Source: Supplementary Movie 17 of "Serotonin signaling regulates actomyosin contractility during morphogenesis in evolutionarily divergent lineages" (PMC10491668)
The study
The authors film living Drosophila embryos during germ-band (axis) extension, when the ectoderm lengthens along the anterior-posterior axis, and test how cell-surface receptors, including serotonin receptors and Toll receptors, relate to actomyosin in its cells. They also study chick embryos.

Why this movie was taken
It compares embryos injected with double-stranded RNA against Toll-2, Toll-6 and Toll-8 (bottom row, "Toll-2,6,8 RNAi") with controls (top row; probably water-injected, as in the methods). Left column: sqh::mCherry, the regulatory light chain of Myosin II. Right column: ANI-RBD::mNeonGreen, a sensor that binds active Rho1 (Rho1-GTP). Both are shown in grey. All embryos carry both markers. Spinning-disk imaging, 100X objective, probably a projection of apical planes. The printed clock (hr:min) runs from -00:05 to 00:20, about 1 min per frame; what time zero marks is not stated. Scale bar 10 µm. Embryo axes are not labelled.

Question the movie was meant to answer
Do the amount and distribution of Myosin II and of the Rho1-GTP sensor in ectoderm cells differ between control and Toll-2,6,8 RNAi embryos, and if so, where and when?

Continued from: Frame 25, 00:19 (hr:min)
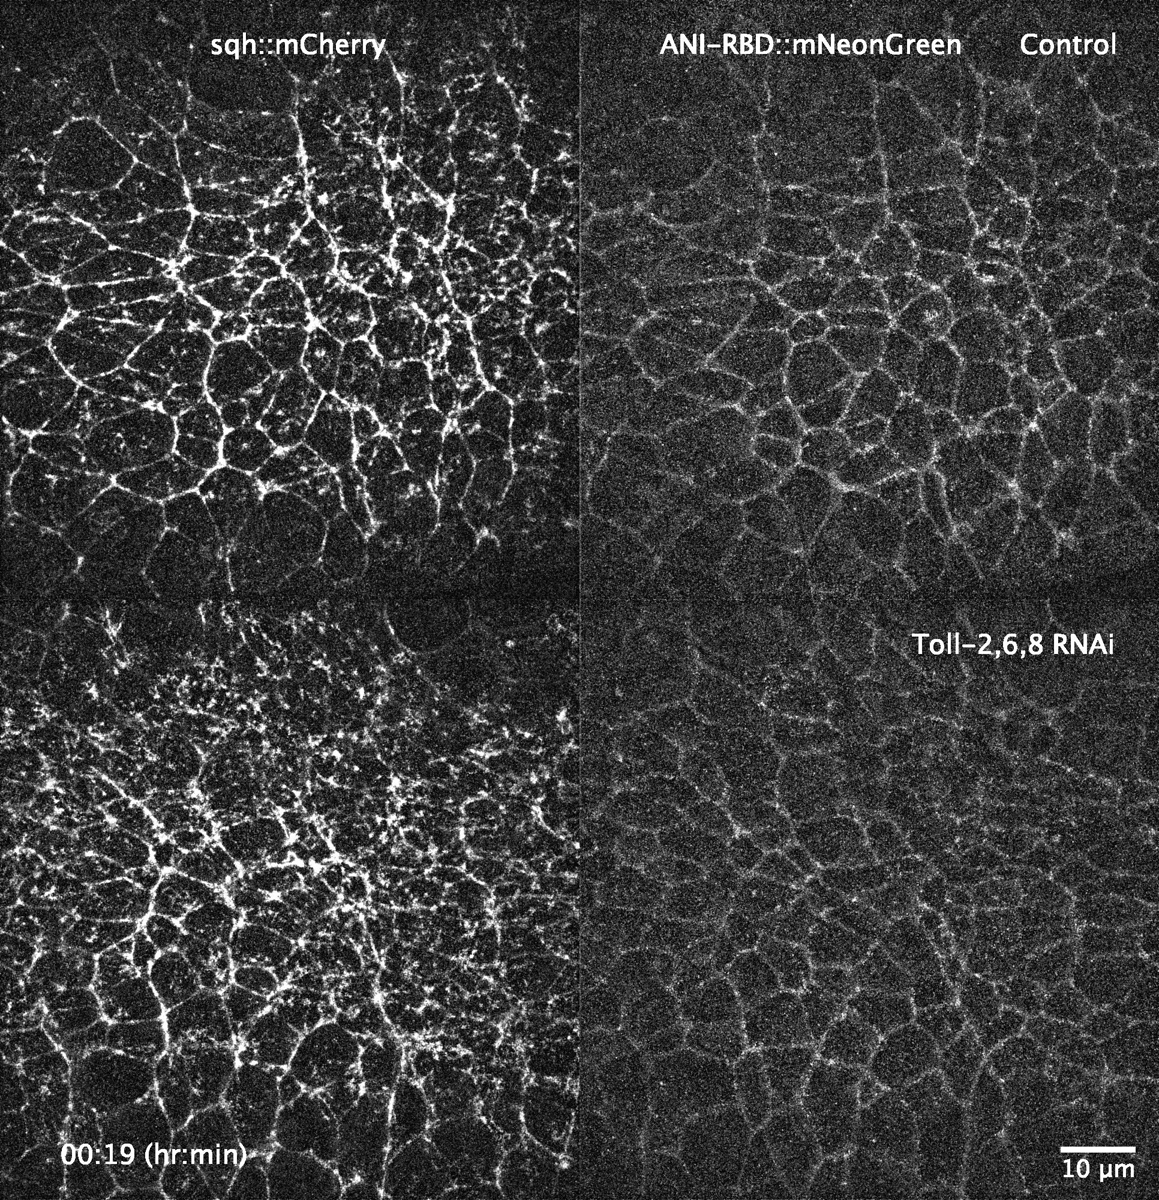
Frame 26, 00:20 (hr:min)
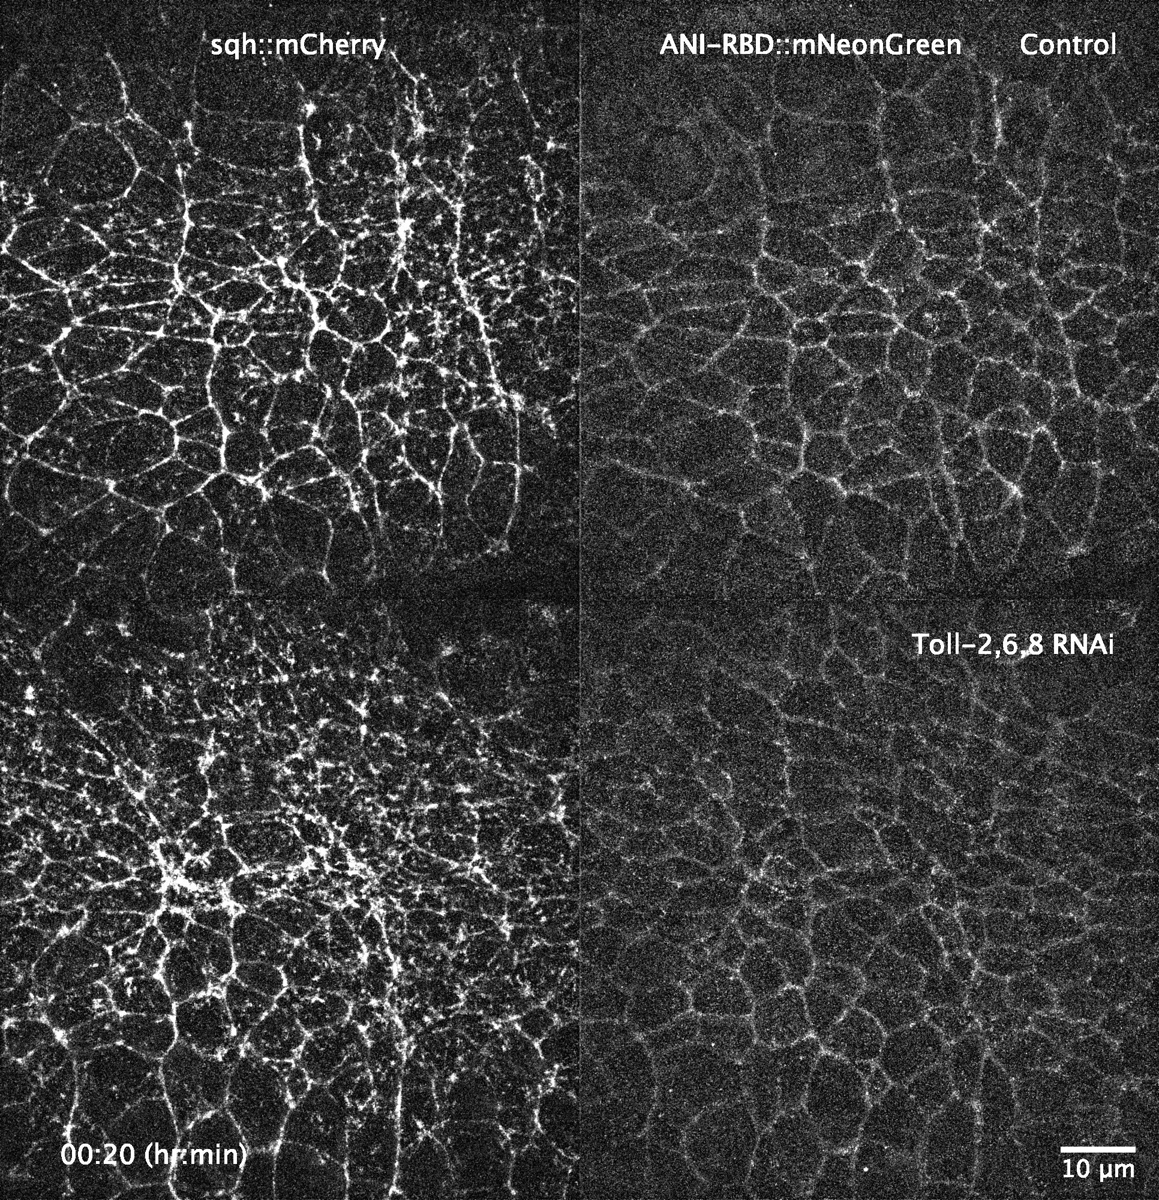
Control cells settle back toward their cables as medial contractions near the trailing line subside. The Rho1-GTP clump seen there a minute ago has gone, in keeping with a short burst, and Sqh on that line forms a longer, straighter cable; the medial clump in the round cell beside the upper cable persists. Elsewhere the sensor is newly strong along a short border and at a vertex, both with dense Sqh, so Rho1 is probably recruiting myosin there instead. The cables move about 1 µm, as in the last two minutes, so fast tissue flow through this region has ended. The cell that was widening is now about 12 µm across, smooth-edged and free of medial Sqh, as expected of mitotic rounding, though no division is seen.

Toll-2,6,8 RNAi cells gather Sqh into a dense, star-like focus joining two neighbouring cables. The cables lie slightly closer there, and a cluster of sensor puncta appears between them, consistent with Rho1-driven contraction across the intervening cell. The thick bar seen across the cables at 00:19 has thinned, so that contraction was brief. The knockdown thus ends with abundant, contractile Myosin II whose shared direction is no weaker than control's, but with shorter cables, more medial clusters and weaker junctional Rho1-GTP signal; one embryo each cannot separate this from differences in stage or expression.

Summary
The ectoderm lengthens by exchanging neighbours. Rho1-GTP, acting through Rok, is known to activate Myosin II in medial pulses and on polarised junctions. At -00:05, control cells already align some Sqh across several cells and show strong Rho1-GTP sensor on borders. Their sheet flows at about 2 µm per minute, speeds up to 4-5 µm per minute from 00:03 to 00:10, and slows to about 1 by 00:18. Long Sqh cables persist as the sheet flows, while medial clusters mostly rise and fall within a minute or so. Sensor enrichment is mostly brief and local, over cables that last for minutes. At one site a short border shrank, six borders met at 00:11, and from 00:13-00:14 a new contact of about 2 µm opened between cells that had been apart: a small neighbour exchange.

Toll-2,6,8 RNAi cells begin with scattered Sqh puncta and a faint sensor. They gain Sqh as steadily as control, much of it in dense clusters, and build aligned cables by 00:16-00:20. Their sheet moves only about 1 µm per minute until 00:07 and 1-2 afterwards. Their sensor stays weak apart from brief patches and one directed line at 00:17-00:18. The system still contracts, but moves tissue less while control flows fast.

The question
Partly. The junctional Rho1-GTP sensor is weaker in RNAi throughout, by about a quarter at -00:05 and about a tenth at 00:20; the gap narrows mainly because control dims. Junctional Myosin II is slightly lower in RNAi at -00:05 and equal from about 00:03; medial Myosin II is, if anything, higher. Distribution differs by time. Before about 00:06, control Sqh and sensor share a direction clearly more than RNAi. By 00:17-00:20 RNAi alignment has risen to match or exceed control, whose own has fallen. What lasts longer is that control cables are more continuous and more of its Sqh is junctional. Planar bias is thus weakened or delayed, not lost. This fits Toll receptors promoting early junctional Rho1 activity and cable organisation; embryos lacking them are known to extend less and lose myosin polarity [PMC9116419]. Another Toll-2,6,8 RNAi embryo from this study also flows more slowly than its control early, and is likewise no less aligned late. One embryo each here, arbitrary intensity units and possible differences in stage, position, focus, expression or knockdown strength prevent a firm answer.

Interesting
1. Junctional Sqh rises by roughly 70-90% from -00:05 to about 00:16 in both embryos, while the sensor does not rise and falls about a fifth in control by 00:20. Myosin may be retained by tension or slower turnover, or the sensor may bleach. The mismatch is fairly clear, its cause unknown. Test with Sqh FRAP and a non-binding mNeonGreen control.

2. RNAi cables concentrate in one part of the field, with clusters dominating elsewhere (00:08-00:20). Some late cables may be parasegment boundaries, which enrich Myosin II during extension [PMC4915814], or another cue may support them. Confidence is moderate, as curvature could contribute. Test by marking parasegments and embryo axes, with local Rok inhibition.

3. Control cells between cables become narrow, with thin Sqh-marked borders spanning cable to cable (00:16, 00:20). Cables or tissue flow may stretch them. Narrow profiles are visible, but whether the same cells changed is uncertain. Test by membrane tracking and by cutting cables with a laser: pulled cells should shorten.

